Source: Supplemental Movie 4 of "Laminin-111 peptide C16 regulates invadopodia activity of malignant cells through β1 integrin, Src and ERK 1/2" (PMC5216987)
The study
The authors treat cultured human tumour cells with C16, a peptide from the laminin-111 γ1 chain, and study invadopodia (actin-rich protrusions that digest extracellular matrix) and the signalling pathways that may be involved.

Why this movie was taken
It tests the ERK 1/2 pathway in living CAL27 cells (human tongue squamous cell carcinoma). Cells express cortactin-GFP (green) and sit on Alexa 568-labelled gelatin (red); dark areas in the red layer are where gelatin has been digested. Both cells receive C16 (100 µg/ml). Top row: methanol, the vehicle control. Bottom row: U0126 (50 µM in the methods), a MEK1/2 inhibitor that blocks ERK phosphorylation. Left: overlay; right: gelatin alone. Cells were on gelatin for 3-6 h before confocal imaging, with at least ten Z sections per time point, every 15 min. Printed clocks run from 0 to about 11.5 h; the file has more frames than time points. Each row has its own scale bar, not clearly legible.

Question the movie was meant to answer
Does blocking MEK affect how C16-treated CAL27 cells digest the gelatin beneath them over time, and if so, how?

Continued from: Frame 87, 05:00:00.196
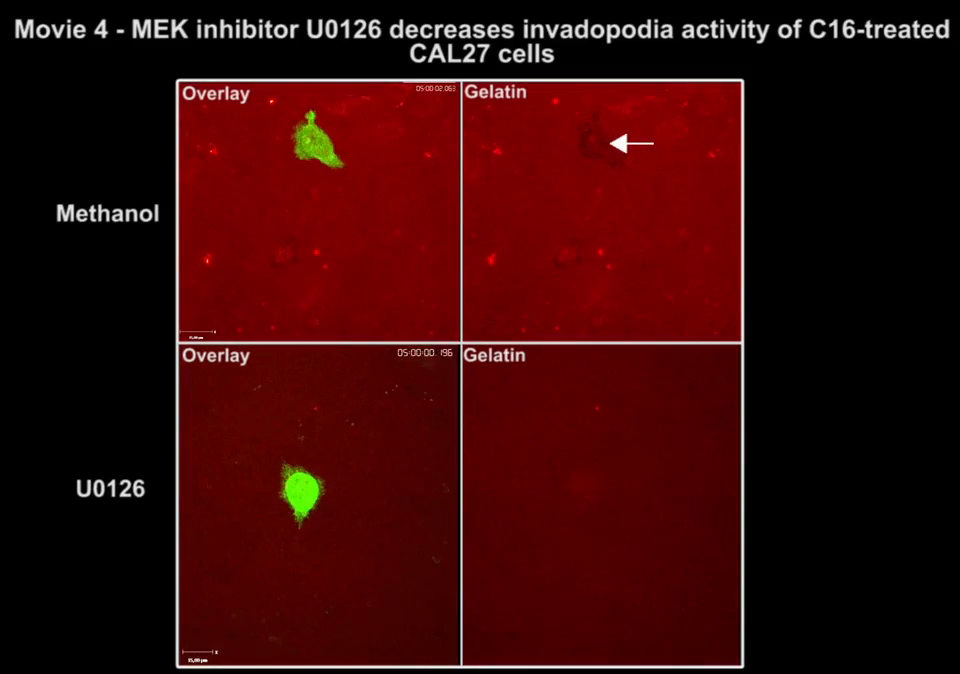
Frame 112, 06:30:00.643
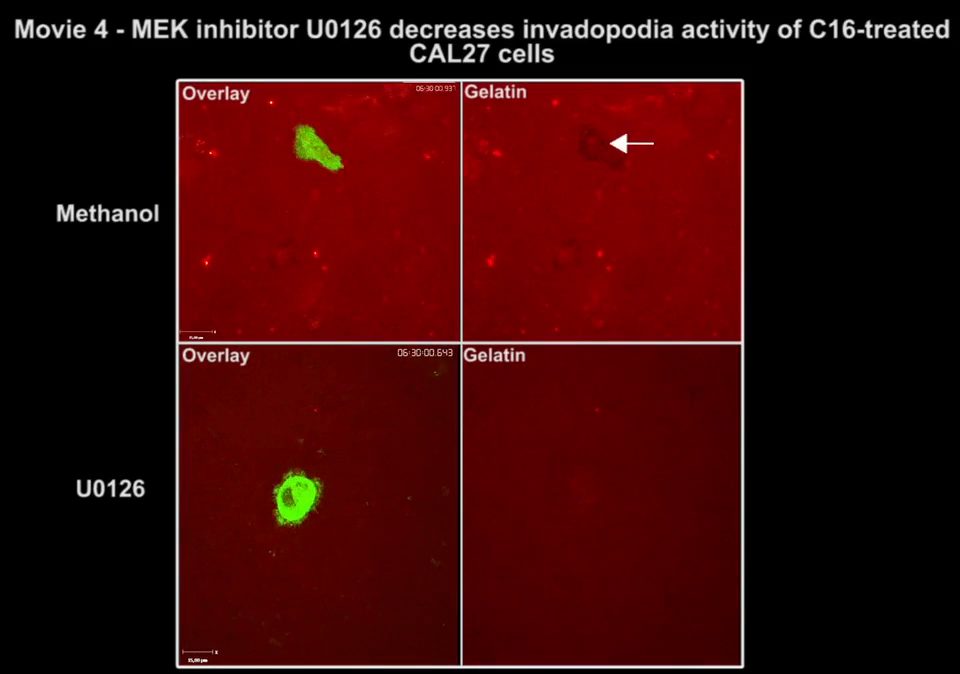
The U0126 cell begins to spread and shifts its body as it does so. Between 05:00 and 06:30 its footprint grows by about a fifth, it gains five times the ground it gives up, and its centre moves by about a seventh of a cell diameter. It absorbs the lower taper by about 06:00, puts out a new fringe on the lower flank, and ends rounder with short ruffles and spikes almost all round. With MEK inhibited, protrusion can therefore outweigh contraction, but without lasting polarity. A large cortactin-poor area opens in the body from about 05:30 and persists. It is probably the nucleus, exposed as the cytoplasm over it thins with spreading or as focus shifts; a vacuole is also possible.

The vehicle cell does the opposite: it retracts its necked knob between 05:30 and 05:45 and shrinks by nearly a fifth to a blunt wedge with one tail. That pole's adhesions were evidently temporary.

The dark gelatin reaches its widest at 05:30, nearly twice its extent at 00:15, but the ground the cell then uncovers is no longer dark by 06:30. In the study's other C16 movies, most dark gelatin stays dark after a cell moves off it, so the recovered edge here was probably shading or displacement. Under the U0126 cell the diffuse brightening fades, and one small bright spot appears at 06:00-06:15, perhaps gathered or internalised gelatin. There is no dark hole.

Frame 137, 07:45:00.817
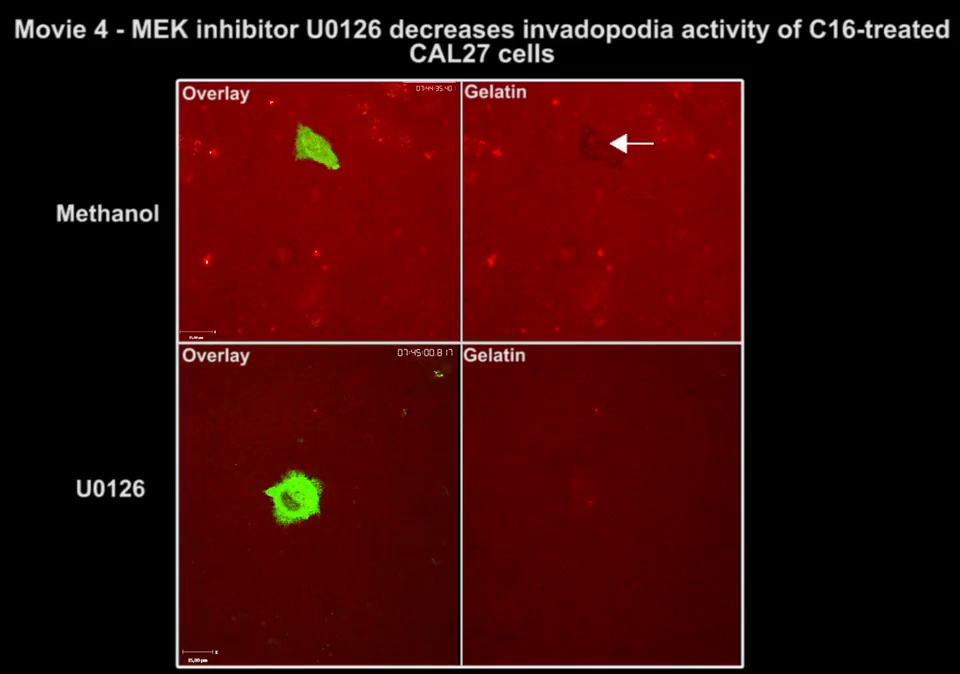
The U0126 cell keeps spreading almost in place, adding about a tenth to its footprint. Its thick body broadens into a polygon, and cortactin-GFP fills more of the former spiky fringe, probably as branched actin and cytoplasm advance between the spikes. By 07:15 it has a pointed corner on its lower flank, which it loses by 07:30, and by 07:45 a stout point has grown from the opposite side. With MEK inhibited, it can still build protrusions within 15 minutes but does not keep them. The large cortactin-poor area persists as the cell changes shape, which supports a nucleus.

The vehicle cell briefly roughens its broad end, then smooths into a tapered wedge with its tail still in place, so it remodels without migrating.

The dark gelatin beneath it now shrinks by about a sixth and becomes shallower. Completed digestion would not reverse, so some of the earlier darkening was reversible shading, deformation or focus. Under the U0126 cell, a discrete bright spot is present in the cytoplasm at every time point from 07:00 to 07:45, inside a faint diffuse glow. Its small size argues against simple bleed-through from the broad cortactin-GFP signal, so gathered or internalised gelatin is more likely. No dark hole appears.

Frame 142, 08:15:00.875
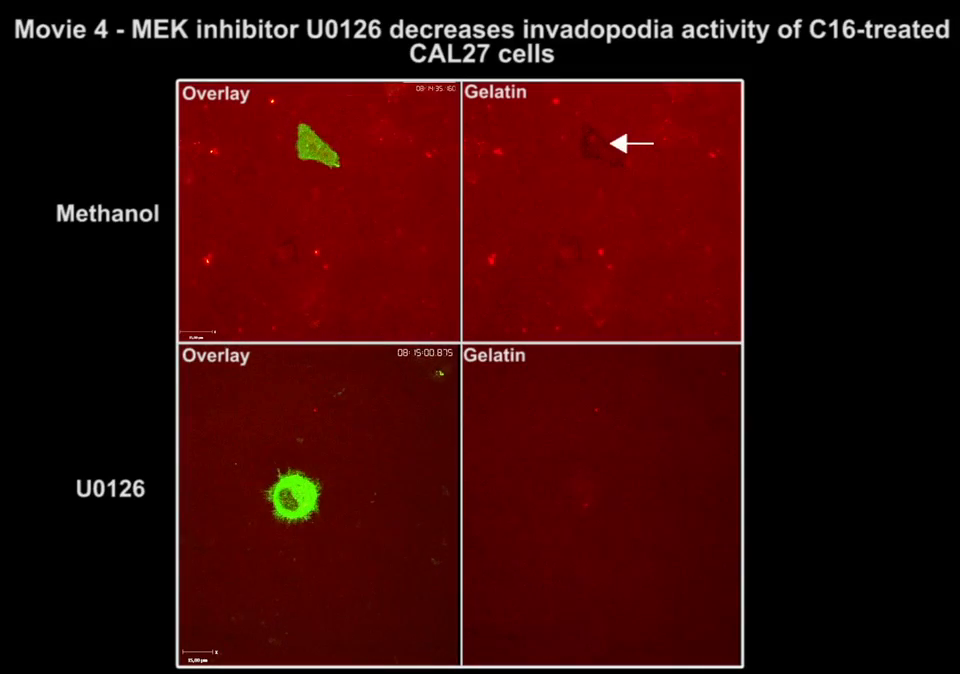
The U0126 cell rounds its outline without giving up its spread area. Its stout point is mostly withdrawn by 08:00, and by 08:15 the thick body is nearly circular, ringed by fine cortactin-poor spikes, yet the footprint changes by only about 2%, with gains and losses nearly balanced. Many spikes are probably retraction fibres left where small protrusions pulled back, though some could be filopodia. With MEK inhibited, the cell therefore redistributes its edge rather than collapsing, and it does not move off. The large cortactin-poor area is now a smooth-edged oval, which strengthens the case for a nucleus.

The vehicle cell keeps its tail but becomes a smoother-sided triangle by 08:15, with a slightly smaller footprint. Its cortactin-GFP is dimmer, which without spreading is more likely a focus or intensity change than flattening.

The gelatin beneath it stays dark around a small pale centre and under the tail, over a slightly smaller area. Both digestion and shading would leave darkness under the cell, so this does not separate them. Under the U0126 cell the bright cytoplasmic spot is still there within the faint glow, with no dark hole.

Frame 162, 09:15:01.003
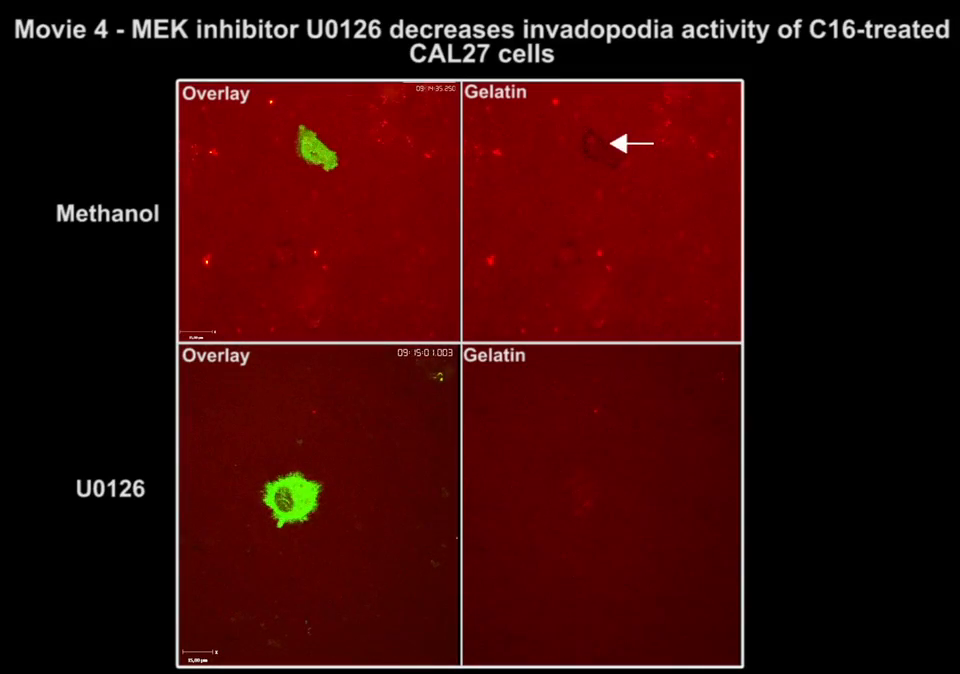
The U0126 cell fills in its fringe while enlarging its footprint only slightly, by about 6%. It thickens several corners by 08:30, looks rounder again at 08:45, then widens at two opposite flanks by 09:00. By 09:15 cortactin-GFP fills much of the former spiky fringe, the bright thick body is about a sixth larger, and a short, stout projection has grown from the lower edge. Branched actin and cytoplasm probably advance between anchored spikes, so MEK inhibition spares this step, although incomplete inhibition is possible.

Bright cortactin streaks now cross the probable nucleus. They could be actin-rich folds above it or ventral structures below it, but no gelatin loss beneath identifies them as active invadopodia.

The vehicle cell narrows, resumes its tapered shape, then blunts its tail and roughens its edges without migrating. The dark gelatin stays strongest at the rim, while its interior is palest around 08:30 and partly darkens again by 09:15. This fluctuation fits changing shading, deformation or focus better than steady digestion, although lasting digestion at the rim remains possible. Under the U0126 cell the bright spot persists and a second appears by 09:00, both in the cytoplasm beside the probable nucleus.

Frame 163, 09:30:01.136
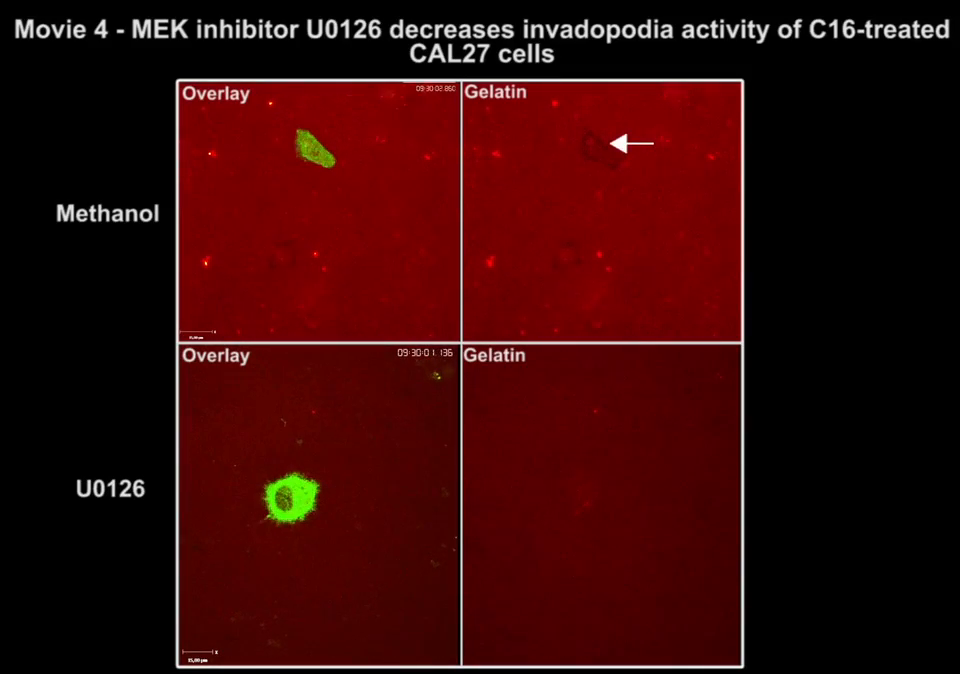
The U0126 cell draws parts of its margin back in, giving up about 4% of its footprint. Within 15 minutes the stout lower projection is gone and the flanks are rounder, edged by short spikes. A thin strand now runs outward from the nearby lower flank. It is probably a retraction fibre, although it lies to one side of the lost projection and could be a new filopodium. The cortactin streaks over the probable nucleus give way to a fine, grainy texture, so they were short-lived folds or left the focal plane, which weakens the case for stable ventral invadopodia there.

The vehicle cell also smooths its roughened edges into a tapered wedge, with a smaller footprint and dimmer cortactin-GFP. The dark gelatin beneath it becomes shallower at the same time, which a change of focus could explain, and its area does not expand. The unlabelled patch elsewhere looks more distinctly dark-rimmed, so a rim still cannot prove cortactin-driven digestion.

Under the U0126 cell the bright spots increase to about four and line up from the cytoplasm toward the flank that bears the strand. They probably mark gathered or internalised gelatin, and no dark hole appears.

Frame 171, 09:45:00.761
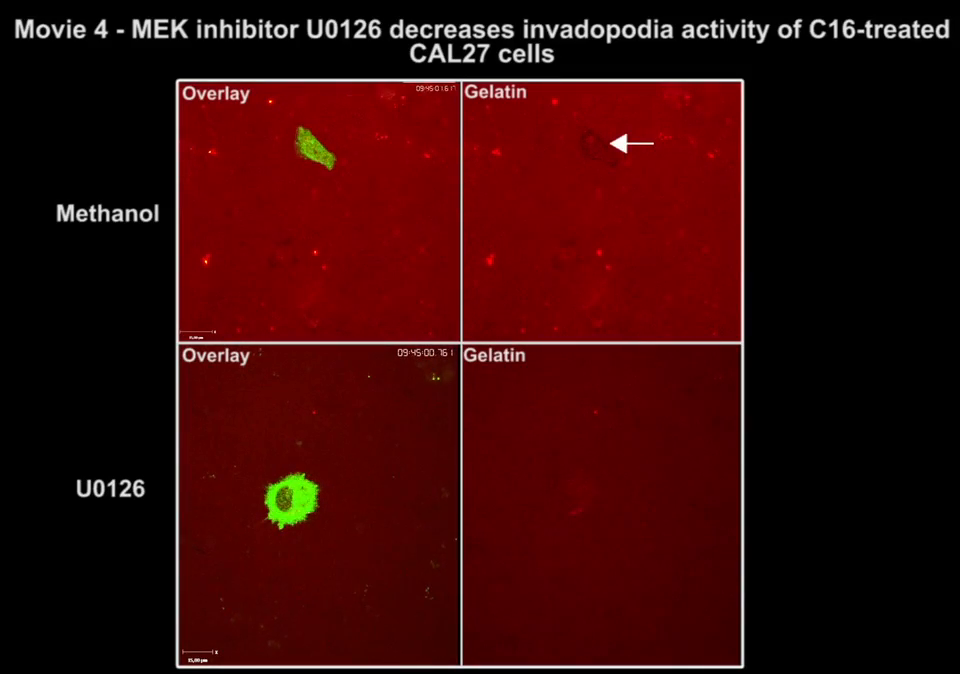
The U0126 cell pushes its edge outward again, showing that the withdrawal at 09:30 was another brief phase. A small blunt knob emerges from the lower margin, close to where the stout projection was lost, and a smaller point rises from the upper edge. Branched actin probably drives both, so MEK inhibition still leaves protrusion able to restart within 15 minutes. The thin strand remains but its exposed part is shorter as the margin advances beside it, which favours an anchored retraction fibre over a growing filopodium. The body stays in place.

The vehicle cell narrows at its waist and flares its tail into a small corner, as expected if contraction draws in the sides while adhesions hold the end.

Its dark gelatin rim persists without clear expansion. The unlabelled patch keeps its dark lumps at the same places around the pale centre, as at 04:45, so it is a fixed feature: either a stationary unlabelled cell or gelatin already removed there. Under the U0126 cell two bright spots now form a short streak in the lower cytoplasm, perhaps gathered or internalised matrix, with no dark hole.

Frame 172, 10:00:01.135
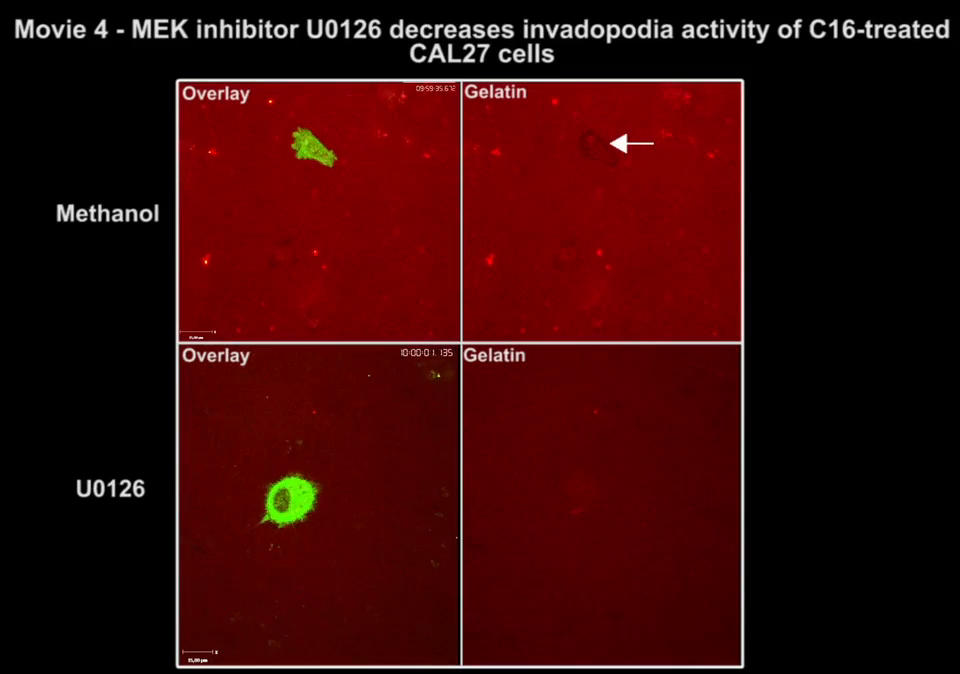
The U0126 cell concentrates its outgrowth at one corner while the rest of its margin pulls in. The blunt lower knob shrinks to a stub, the upper point disappears, and the body becomes a smooth oval fringed with fine spikes. Where the thin strand stood, a cortactin-containing triangle now tapers to a tip beyond the strand's earlier reach. Simple retraction would not carry the tip outward, so branched actin probably advances along or beside the strand. This weakens my retraction-fibre reading and makes a filopodium-like guide more likely. MEK inhibition still permits local protrusion.

The vehicle cell fans out its broad end into finger-like, cortactin-rich ruffles and keeps its narrow tail anchored, restoring a front-to-tail shape without clear migration.

Its dark gelatin does not spread under the new ruffles and becomes slightly smaller. Thin ruffles may simply shade too little, so this does not show that the remaining darkness under the body is lasting digestion. The unlabelled patch keeps its place and pattern. Under the U0126 cell the two bright spots stay in the lower cytoplasm, on the side of the growing corner, and no dark hole appears.

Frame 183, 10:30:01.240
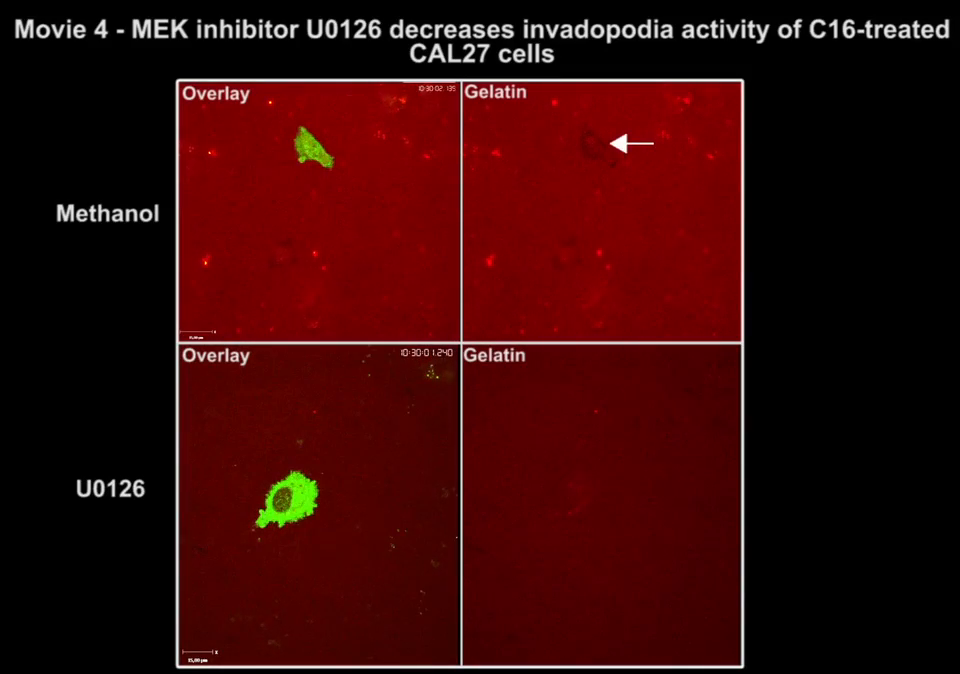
The U0126 cell turns its thin corner into a stout arm and respreads on the opposite side, so it briefly has two poles. By 10:15 cortactin-GFP fills the narrow triangle into a broad wedge, and a ruffle rises from the upper edge. By 10:30 the wedge is a knobbed arm, the upper edge a blunt peak, and thick projections replace much of the spiky fringe. The arm widens more than it lengthens, as expected if branched actin fills in along an already attached strand. MEK inhibition therefore still spares cortactin-rich outgrowth. A streak crosses the probable nucleus at 10:15 and is gone by 10:30, again too brief for a stable invadopodium.

The vehicle cell withdraws its finger-like ruffles by 10:15, then becomes a smoother triangle with a flared tail, without clear migration.

Its dark gelatin stays confined to ground the cell still covers, with only a slight change in area, so digestion and shading remain hard to separate there. Under the U0126 cell the bright streak resolves into several small spots along the lower cytoplasm, with another beside the nucleus. Spots held by the cell fit internalised gelatin, and no dark hole appears. Protrusion and visible matrix loss are thus separable here.

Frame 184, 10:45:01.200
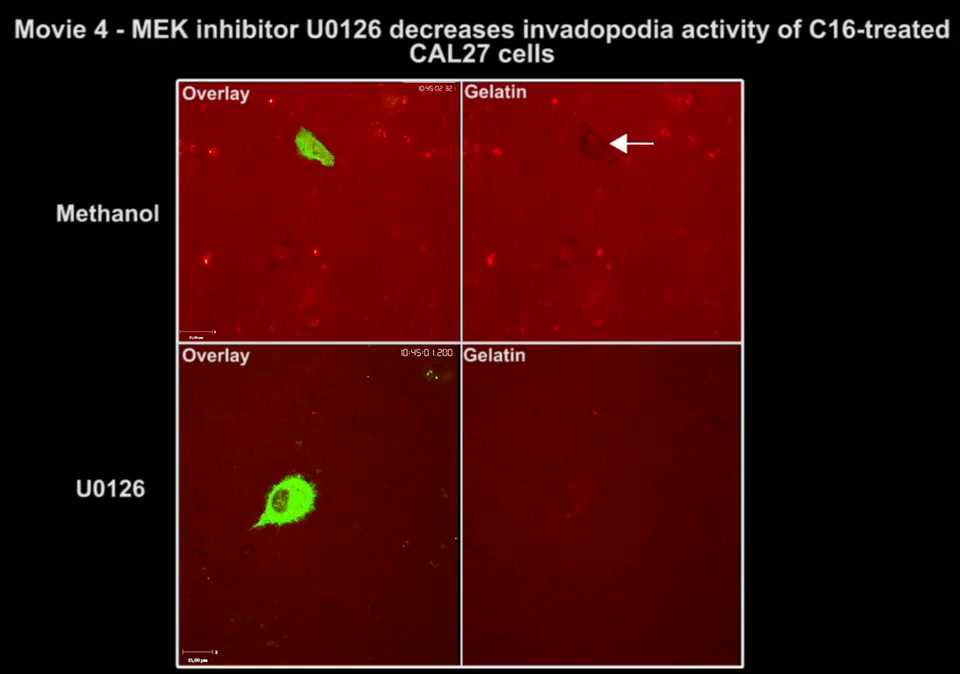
The U0126 cell drains its stout arm and contracts into a teardrop, so its two-poled shape lasts no longer than one interval. The arm loses its knob and narrows to a taper ending in a faint, cortactin-poor tip that reaches slightly past the old knob. Contraction has probably pulled cytoplasm and branched actin back while an adhesion holds the tip, although a thin new extension there is possible. This corner has now gone from strand to triangle to arm and back to a taper, which suggests a site of repeated attachment. The upper peak and blunt projections give way to short, fine spikes.

The vehicle cell smooths into a slimmer wedge with a blunter, thicker tail and stays in place.

Its dark gelatin rim persists without expanding. Under the U0126 cell the bright arc is a row of about four small spots, and the foremost now lies at the root of the taper. The row has extended toward the arm, as carried vesicles might, so internalised gelatin is more likely than matrix fixed to the substrate. There is again no dark hole.

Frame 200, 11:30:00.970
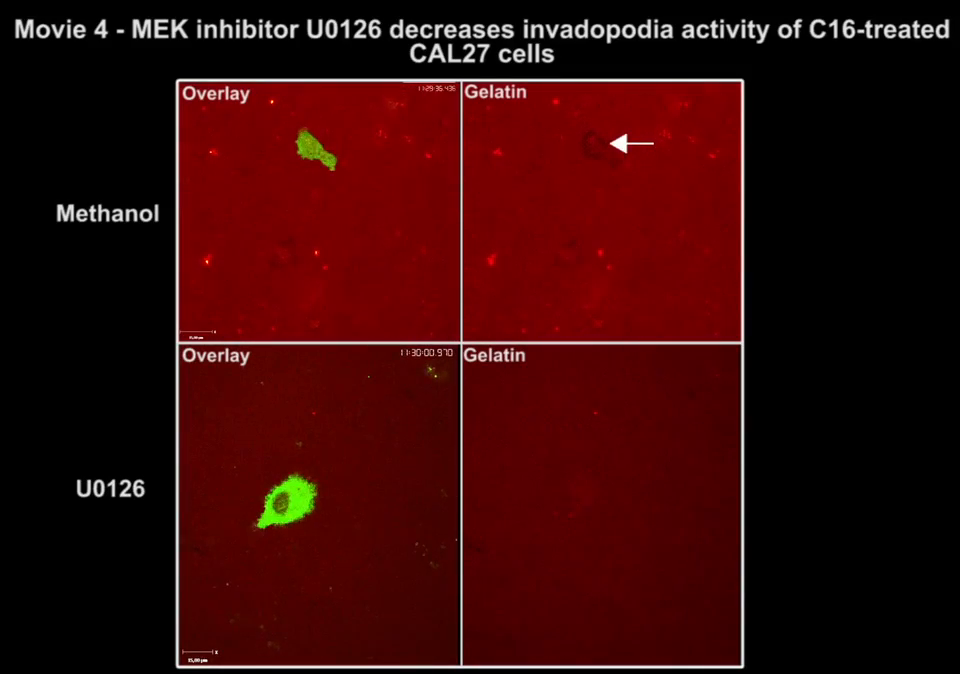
The U0126 cell refills the same corner, supporting a site of repeated attachment. The taper thickens into a blunt arm by 11:00, becomes a lobed knob by 11:15 as the margin roughens, then shortens to a stout stub by 11:30. Branched actin probably fills the attached tip before contraction draws it back. Cortactin streaks again cross the probable nucleus, without matrix loss to mark them as active invadopodia.

The vehicle cell pinches in a waist and swells its tail into a knob, probably by contraction between two anchored ends. It is still in place, but its footprint is now less than half its maximum at 02:30.

The dark gelatin has shrunk with it, back to about its extent at 00:15. The ground vacated since 05:30 shows no measurable darkness, so only the patch still under the cell could be lasting digestion, and shading cannot be excluded there. Under the U0126 cell the row of bright spots persists to 11:15, and two remain at 11:30, one in the root of the arm; no hole appears. The pair shows protrusion without visible matrix loss when MEK is inhibited. It does not show accumulating digestion in the vehicle cell, so with one cell per condition and different starting states it is only weakly suggestive.

